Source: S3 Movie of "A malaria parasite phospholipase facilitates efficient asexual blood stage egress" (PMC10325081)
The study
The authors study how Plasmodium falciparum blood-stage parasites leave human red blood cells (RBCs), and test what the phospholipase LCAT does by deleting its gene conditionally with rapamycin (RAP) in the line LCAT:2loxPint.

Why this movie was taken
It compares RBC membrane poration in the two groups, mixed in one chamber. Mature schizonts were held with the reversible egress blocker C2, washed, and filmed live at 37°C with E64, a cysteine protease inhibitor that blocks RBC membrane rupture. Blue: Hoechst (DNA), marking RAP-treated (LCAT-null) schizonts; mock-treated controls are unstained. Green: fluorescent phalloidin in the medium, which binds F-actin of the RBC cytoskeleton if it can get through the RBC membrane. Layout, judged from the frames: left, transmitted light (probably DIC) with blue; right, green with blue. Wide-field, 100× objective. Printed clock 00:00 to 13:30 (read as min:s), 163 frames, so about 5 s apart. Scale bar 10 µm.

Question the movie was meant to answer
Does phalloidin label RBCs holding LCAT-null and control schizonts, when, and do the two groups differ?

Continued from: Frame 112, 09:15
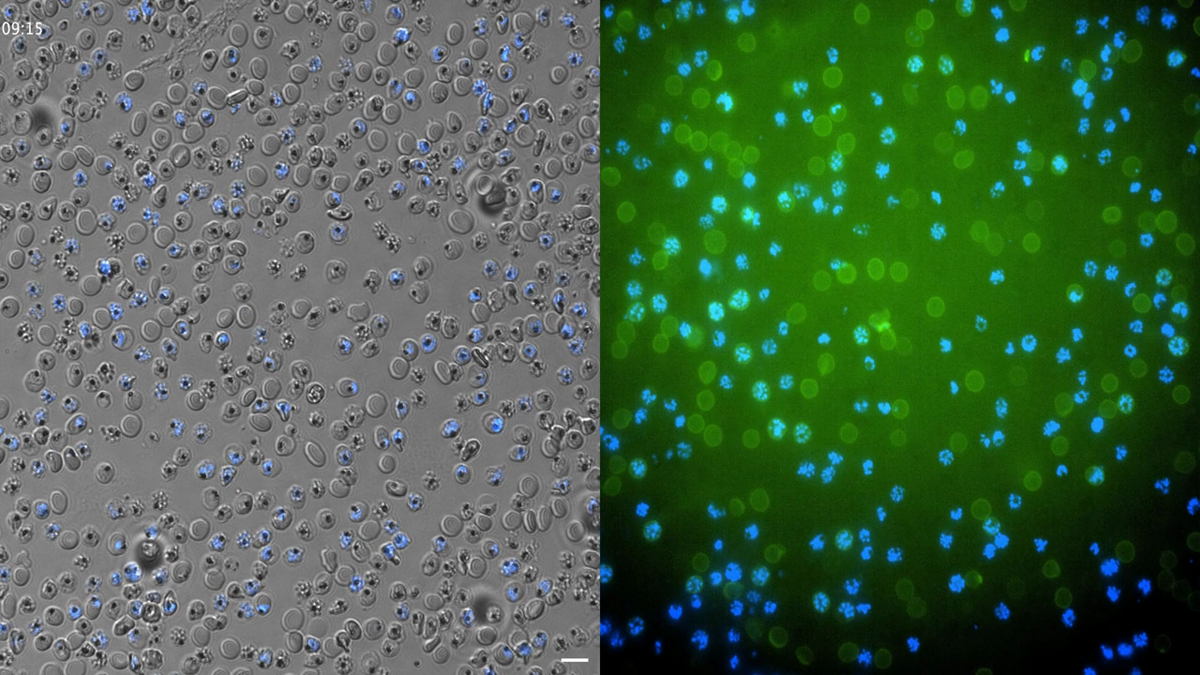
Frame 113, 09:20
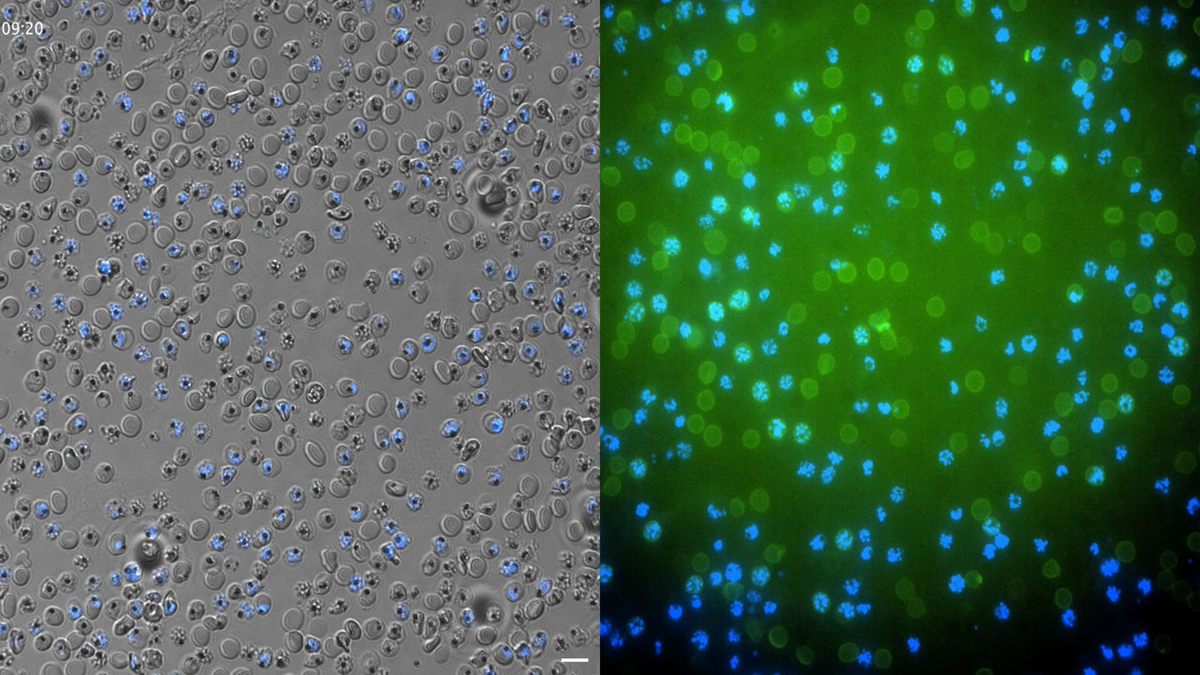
Neither group clearly starts to porate in these 5 s, but the LCAT-null schizont below mid-field goes on rounding up its host RBC, still without a distinct phalloidin rim. The weak outline beside the mid-field clump, around a lysed smooth RBC, is unchanged. The very faint outline at the left around an unstained schizont barely exceeds the diffuse probe.

The standing difference among LCAT-null parasites is informative. Most phalloidin-labelled ones hold separate merozoites and nuclei spread through a rounded cell whose RBC shadow has gone, whereas most unlabelled ones keep a compact, lobed cluster within a visible RBC body. Free merozoites are what one expects once the vacuole has ruptured and E64 holds them inside the host cell. That favours egress over handling damage for these cells. Compact, unlabelled LCAT-null schizonts are therefore probably waiting at or before vacuole rupture, although there is no vacuole marker to confirm it. A brief haze in the Hoechst signal makes nuclear detail less reliable in this frame.

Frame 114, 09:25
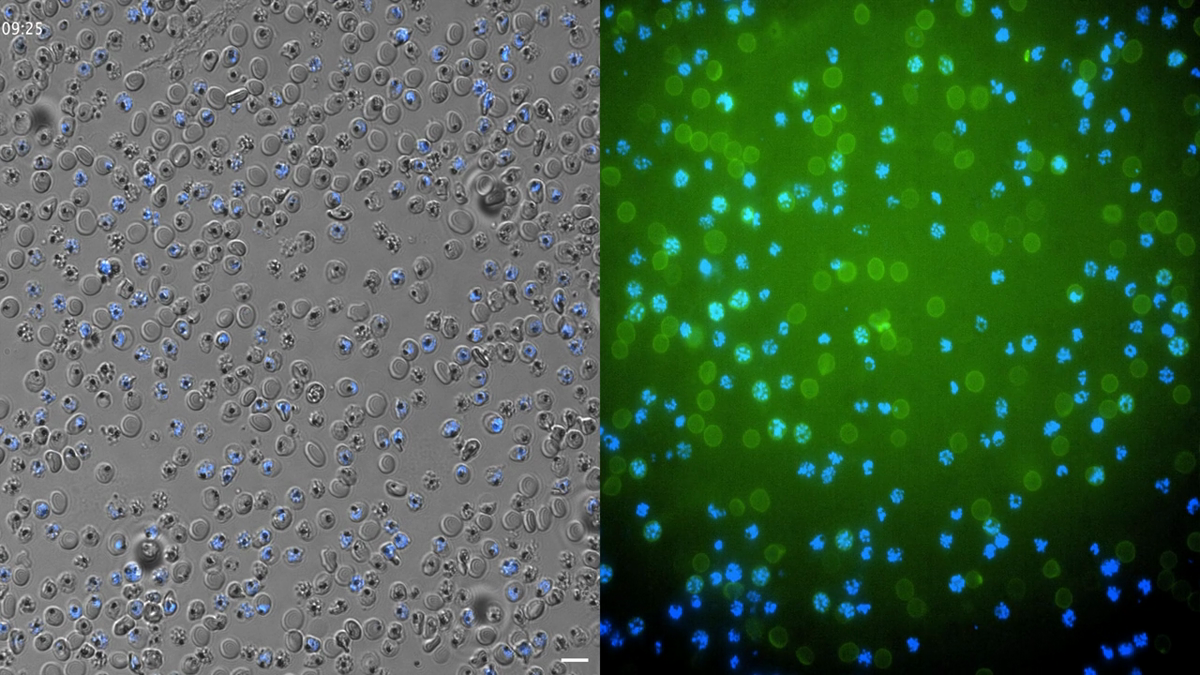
Neither group clearly gains a new rim in these 5 s. The LCAT-null schizont below mid-field now sits in a nearly spherical RBC with its nuclei drawn together, as expected shortly before the vacuole ruptures, and any phalloidin is still too weak to call. The very faint phalloidin outline at the left, around an unstained schizont, is slightly clearer. Because that cell shows discrete merozoites, it is probably a control beginning to label.

The LCAT-null schizonts already labelled keep their separate nuclei inside rounded RBCs, with no rupture or merozoite release, as expected if E64 is holding them after poration.

The match between dispersed nuclei and labelling is not perfect: a few LCAT-null schizonts have fairly spread nuclei but no rim. Most of these still show a smooth RBC body in transmitted light, so their vacuoles have probably not opened, and fading Hoechst also makes packed nuclei easier to resolve. Loss of the RBC shadow with sudden visibility of merozoites is therefore a better sign of opening than nuclear spread alone.

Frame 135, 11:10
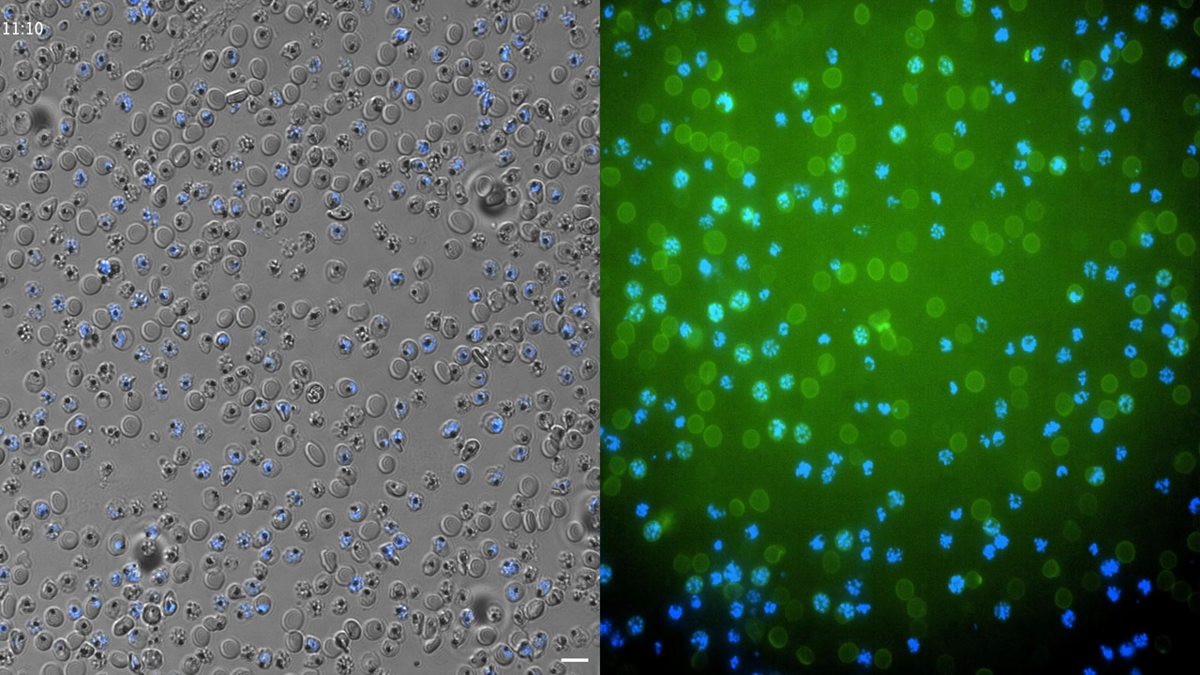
LCAT-null parasites continue to open their host RBCs, about as often as controls: some ten LCAT-null schizonts and eleven unstained cells with merozoites begin to label between 09:25 and 11:10. The LCAT-null schizont below mid-field gives the clearest sequence. Its round RBC tightens around closely packed nuclei at about 09:45; by 10:00 the RBC shadow has gone and merozoites and nuclei lie loose inside it, while phalloidin climbs. Rounding, vacuole rupture and RBC poration thus occur in this LCAT-null cell, with the last two too close together to separate.

A second LCAT-null schizont, above mid-field, was only barely labelled at 09:25 and by 11:10 has separate nuclei in a clear phalloidin outline. Handling damage is unlikely for either. Both remain unruptured, as expected under E64.

Many LCAT-null schizonts still keep compact, unlabelled nuclei inside an intact-looking RBC. Some newly labelled cells without Hoechst are smooth RBCs that disappear from transmitted light, again probably haemolysis. A blurred, labelled body passing an already porated LCAT-null schizont at the lower left is probably a loose ghost.

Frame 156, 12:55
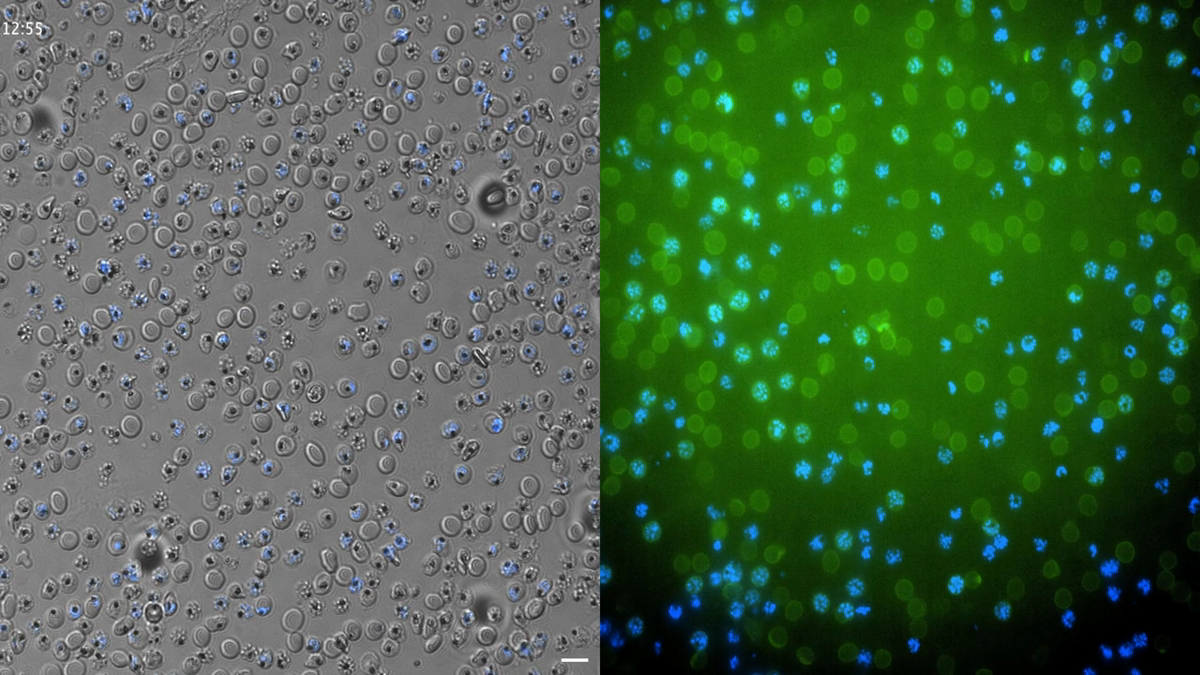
Both groups are still porating. Between 11:10 and 12:55, about five more LCAT-null schizonts and five unstained cells with merozoites begin to label, and the LCAT-null cells that opened in the preceding two minutes brighten markedly. The lower count partly reflects slow filling: a RBC opening now would not yet stand out from the diffuse probe. The longest-labelled rims keep about the same contrast or dim slightly.

Many LCAT-null schizonts still hold compact, unlabelled nuclei nearly 13 minutes in. In transmitted light most remain inside a visible RBC body, so they are probably unopened rather than masked by Hoechst. They may be delayed, arrested upstream, or not mature enough to respond to C2 washout; unstained parasites with unopened RBCs are also common.

Many unstained rims, including the mid-field pair, enclose discrete merozoites and are probably porated controls. Others surround empty outlines or one small parasite. Both groups remain unruptured, as expected under E64.

A blurred ghost drifts across a LCAT-null schizont at the right, which shows no distinct rim once uncovered, so its transient label was overlap.

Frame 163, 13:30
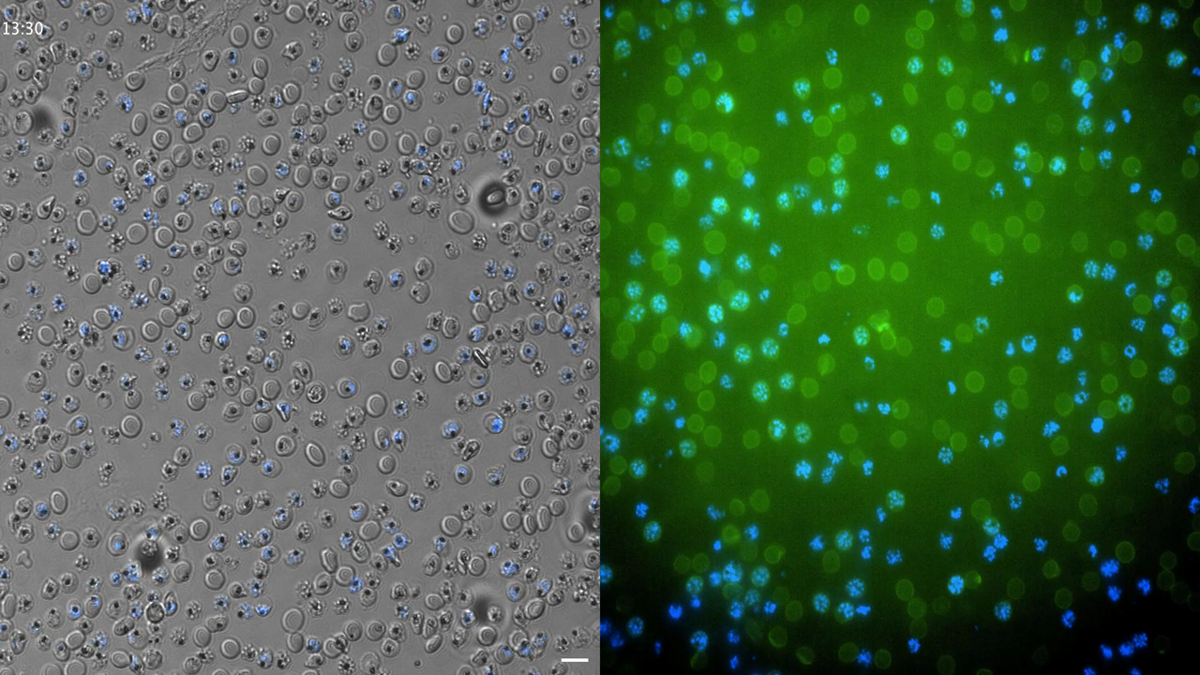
No new rim becomes convincing over these last 35 s, but the interval is shorter than the time a RBC takes to fill, so this does not mean poration has ended. Recently opened cells still brighten while older rims hold steady, and none bursts or releases merozoites, so E64 still appears to hold them between poration and rupture.

At the end, about 60 of some 180 Hoechst-stained LCAT-null schizonts carry phalloidin. Their labelled members mostly hold loose merozoites, as do a comparable number of labelled unstained cells. LCAT is therefore not strictly needed to make the RBC membrane permeable. Many LCAT-null parasites remain compact and unlabelled, which fits slow progress at or before vacuole rupture, but immature parasites that never responded to C2 washout would look the same, and unopened unstained parasites are also numerous. Fluorescence falls off toward the lower right, so a few weak rims there could be missed.

This one field gives no clear difference in timing between the groups. Excluding a modest delay would need counts of mature schizonts in each group across replicate fields.

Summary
Mature schizonts lie inside a vacuole within an RBC. From other work, once C2 is washed out, PKG triggers SUB1 release, the vacuole ruptures and the RBC membrane becomes leaky at about the same moment [PMC5500368]. E64 blocks the final rupture and also delays vacuole opening [PMC5500368]. Phalloidin reports the leak by labelling the RBC cytoskeleton.

A few dozen RBCs are labelled from the start; many already hold loose merozoites and had probably porated before filming. New openings begin within the first minute in both groups and continue cell by cell throughout. In transmitted light the RBC shadow is lost abruptly and merozoites become discrete; phalloidin becomes visible typically about 20 s later and takes about 4 minutes to approach its plateau. About 53 LCAT-null schizonts and 67 unstained cells with merozoites become labelled during the movie, while roughly a third of the unstained newly labelled cells are smooth or lightly infected RBCs that lyse. Porated schizonts stay unruptured, as expected under E64. Many parasites of both kinds remain unopened at the end.

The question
Largely answered for whether and when, less so for a difference. Phalloidin labels RBCs holding LCAT-null and control schizonts, so LCAT is not strictly required for poration (02:05, 05:35, 09:05, 13:30). Labelling of both starts at about 01:00. Among cells opening on film, the median first visible label is about 07:25 for LCAT-null and 06:25 for unstained schizonts, with broad overlap, which does not support a clear difference. About a third of stained schizonts are labelled by 13:30; a rough count suggests a similar share of unstained parasites. A modest delay is not excluded: this is one field, control identity rests on morphology, rims appear minutes before they are bright, and illumination is uneven. Timed counts of mature schizonts over replicates are needed.

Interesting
1. LCAT-null parasites can complete rounding, vacuole rupture and RBC poration: one below mid-field rounds at 09:15–09:25, and its merozoites are loose by 10:00 as phalloidin rises. Another movie of this study shows many LCAT-null merozoites remaining clumped after egress, so the defect may lie in separating merozoites or clearing membranes rather than in opening the RBC. I am fairly confident of the sequence, less of where LCAT acts. A vacuole-membrane marker imaged with phalloidin would test it.

2. RBCs without a mature schizont also lyse: smooth ones fade from transmitted light and then fill with phalloidin (examples at about 01:10 and 06:15). Light damage, handling or factors from porated neighbours could explain this. The event is clear, its cause is not. Uninfected RBCs alone, with and without illumination, or in medium from porating schizonts, would separate these.

3. Opening is abrupt but labelling is slow, so small holes, limited access to F-actin or low free phalloidin may set the pace. The mid-field pair shows this: the cells opened at about 02:35 and 03:45, more than a minute apart, though both look freshly labelled at 04:40. Probes of graded size, or more phalloidin, would tell hole size from binding rate.

